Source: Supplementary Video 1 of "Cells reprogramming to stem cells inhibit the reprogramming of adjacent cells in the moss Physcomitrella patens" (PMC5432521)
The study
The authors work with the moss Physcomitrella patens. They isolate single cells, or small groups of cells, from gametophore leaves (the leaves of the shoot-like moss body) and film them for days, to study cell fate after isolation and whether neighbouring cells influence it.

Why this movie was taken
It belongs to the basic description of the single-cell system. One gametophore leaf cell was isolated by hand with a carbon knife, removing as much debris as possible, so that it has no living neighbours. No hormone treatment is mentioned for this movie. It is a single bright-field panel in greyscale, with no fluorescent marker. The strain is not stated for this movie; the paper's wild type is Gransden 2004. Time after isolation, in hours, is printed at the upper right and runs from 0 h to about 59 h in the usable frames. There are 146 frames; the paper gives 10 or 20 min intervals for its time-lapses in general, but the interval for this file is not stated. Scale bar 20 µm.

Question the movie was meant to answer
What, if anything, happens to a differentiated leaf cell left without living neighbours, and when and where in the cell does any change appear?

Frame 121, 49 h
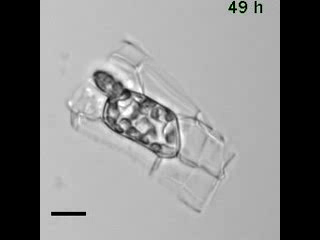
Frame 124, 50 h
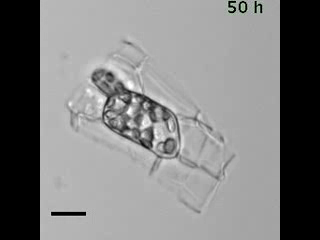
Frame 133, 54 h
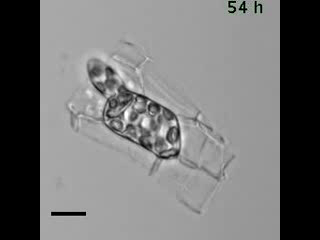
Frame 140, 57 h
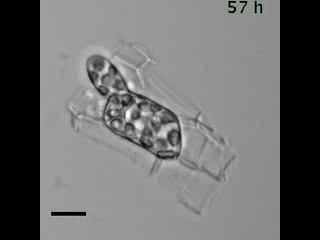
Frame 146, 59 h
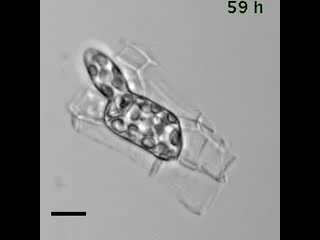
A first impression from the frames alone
The protrusion comes first; a probable partition then forms inside the old cell, so the new tip cell would inherit a piece of mature leaf wall. Seen: a finger is present by 49 h. A curved edge appears inside the parent at 50-51 h and stays in place to 59 h while chloroplasts beside it change. The neck shows no lasting wall, and a chloroplast lies across it late on. Inference: polarity and growth are set up before division, and the division plane follows the position of the nucleus or spindle more than the narrow neck. The daughter would then combine old leaf wall (the corner) with new tip-grown wall. How a mature wall corner behaves inside a protonema-like cell is an open question. Without a wall or nuclear marker, division is not proven.

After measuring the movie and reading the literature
New wall forms inside the old leaf cell
An isolated moss leaf cell first pushes out a finger and some hours later appears to be divided by a wall set back inside the old cell, so the new tip cell probably keeps a corner of the leaf cell; the paper's own figure already marks this wall, and only 3 of the 6 divisions I could read had a clearly set-back wall.

Nothing in this movie marks nuclei, phragmoplast or new wall, so the tests that would prove a division and an inherited piece of leaf wall cannot be run. The one idea that could be tried in other cells, that the plane follows nucleus or spindle more than the neck, was not supported.

What the first reader saw is real, in this one cell. The outgrowth appears at frame 114 (46 h). From about frame 125 (51 h) a line crosses the blunt end of the parent below the neck; it is sharp at 131-138 and persists, weaker, to the last frame. After drift correction its profile matches its own mean at 0.92-0.99 in every frame from 131, against 0.16 +/- 0.43 before frame 111. Two measurements weaken this: the whole cell becomes stiller, and single early frames match up to 0.88 if a small shift is allowed. The line is about 20 um long and about 7 um inside a 10 um neck, by eye.

The best explanation is a normal asymmetric division with the first wall near the base of the outgrowth. In the movies with nuclear markers, daughter nuclei do appear on either side of a new wall. Its depth varies. Of six first walls readable in five movies, three are clearly set back (this cell, Video 2, the second outgrowth of Video 5) and three lie at or near the old cell end (Videos 3, 6 and the first in Video 5). Video 4 is unreadable. Protrusion clearly precedes division in four of six; in both Video 5 events it is faint.

Nuclear position does not predict the wall well. In Video 2 the wall lies about 21 um tipward of the last compact nucleus. In Video 5 the separating chromosomes centre at x about 175 while the wall forms at 187-190, close to the old end at 192. In Video 6 all three coincide. Others have shown spindle position setting the division site in mutant gametophore initials, a different cell type (PMC9072379).

The source paper holds the core. Fig. 1a shows this very cell with cell-plate arrowheads on the two ends of the line, and the text gives the order in 85 of 91 cells. Figs 1-5 and Supplementary Fig. 1 were viewed. I found no discussion of plate depth or inherited leaf wall, and six searches found none, which is weak evidence. What remains is a small geometric remark, testable with aniline blue and a pulse-labelled old wall.

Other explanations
(1) Row of chloroplasts or a vacuole edge mistaken for a wall: 0.06. For: bright field, crowded chloroplasts, falling contrast after frame 139. Against: thin straight double line, fixed while neighbouring chloroplasts change, authors' arrowheads.
(2) Real wall at the neck, inner line something else: 0.01-0.03. For: 3 of the 6 walls read lie at or near the old end. Against: no lasting neck line here.
(3) Focus, drift or codec artefact: 0.01. Registered debris stays sharp (lag-1 r 0.95-0.98); the published still shows the line.
(4) Division before protrusion in this cell: below 0.03. No earlier stable line in the kymograph, but mitosis is invisible. The paper's own count leaves 6 of 91 cells outside the growth-first order or not yet divided.

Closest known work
Nearest: PMC5432521 (source, opened): same cell, plate marked, growth before division counted. Left as new: only that plate depth varies (3 of 6 clearly set back) and that old wall would be inherited.
PMC5290140 (opened, passages): cut-edge leaf cells protrude, then PpCSP1-Citrine marks phragmoplast and septum; no plate position found.
PMC3344888 (opened, passages): tip growth and cytokinesis about 24 h after cutting; no plate position found.
PMC7961494 (opened, passages): protonemal branching; nucleus moves to the site before outgrowth, which is separated at division; branches, not leaf cells.
PMC9072379 (opened, passages): spindle position sets the division site in gametophore initials of a TPX2 mutant; no spindle motility seen in its protonema.
PMC6511839 (opened, passages): isolated-cell transcriptomes; nothing on walls found.
PMC9942845 (title and abstract only): division planes in moss.

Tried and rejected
Self-correlation as a wall signature: rejected, the whole cell quietens. Shift-tolerant template: early frames reach 0.88, so only the sustained run counts. Video 4 as a repeat: a rounded boundary at frames 262-264, about 35 px from the end, resembles the round bodies seen at both ends of the ablated cell, so it is not counted. Nucleus or spindle position as the cause of the plane: not supported in Videos 2 and 5, not separable in Video 6. 'Protrusion clear before division in Video 5' from my first draft: withdrawn after closer viewing.

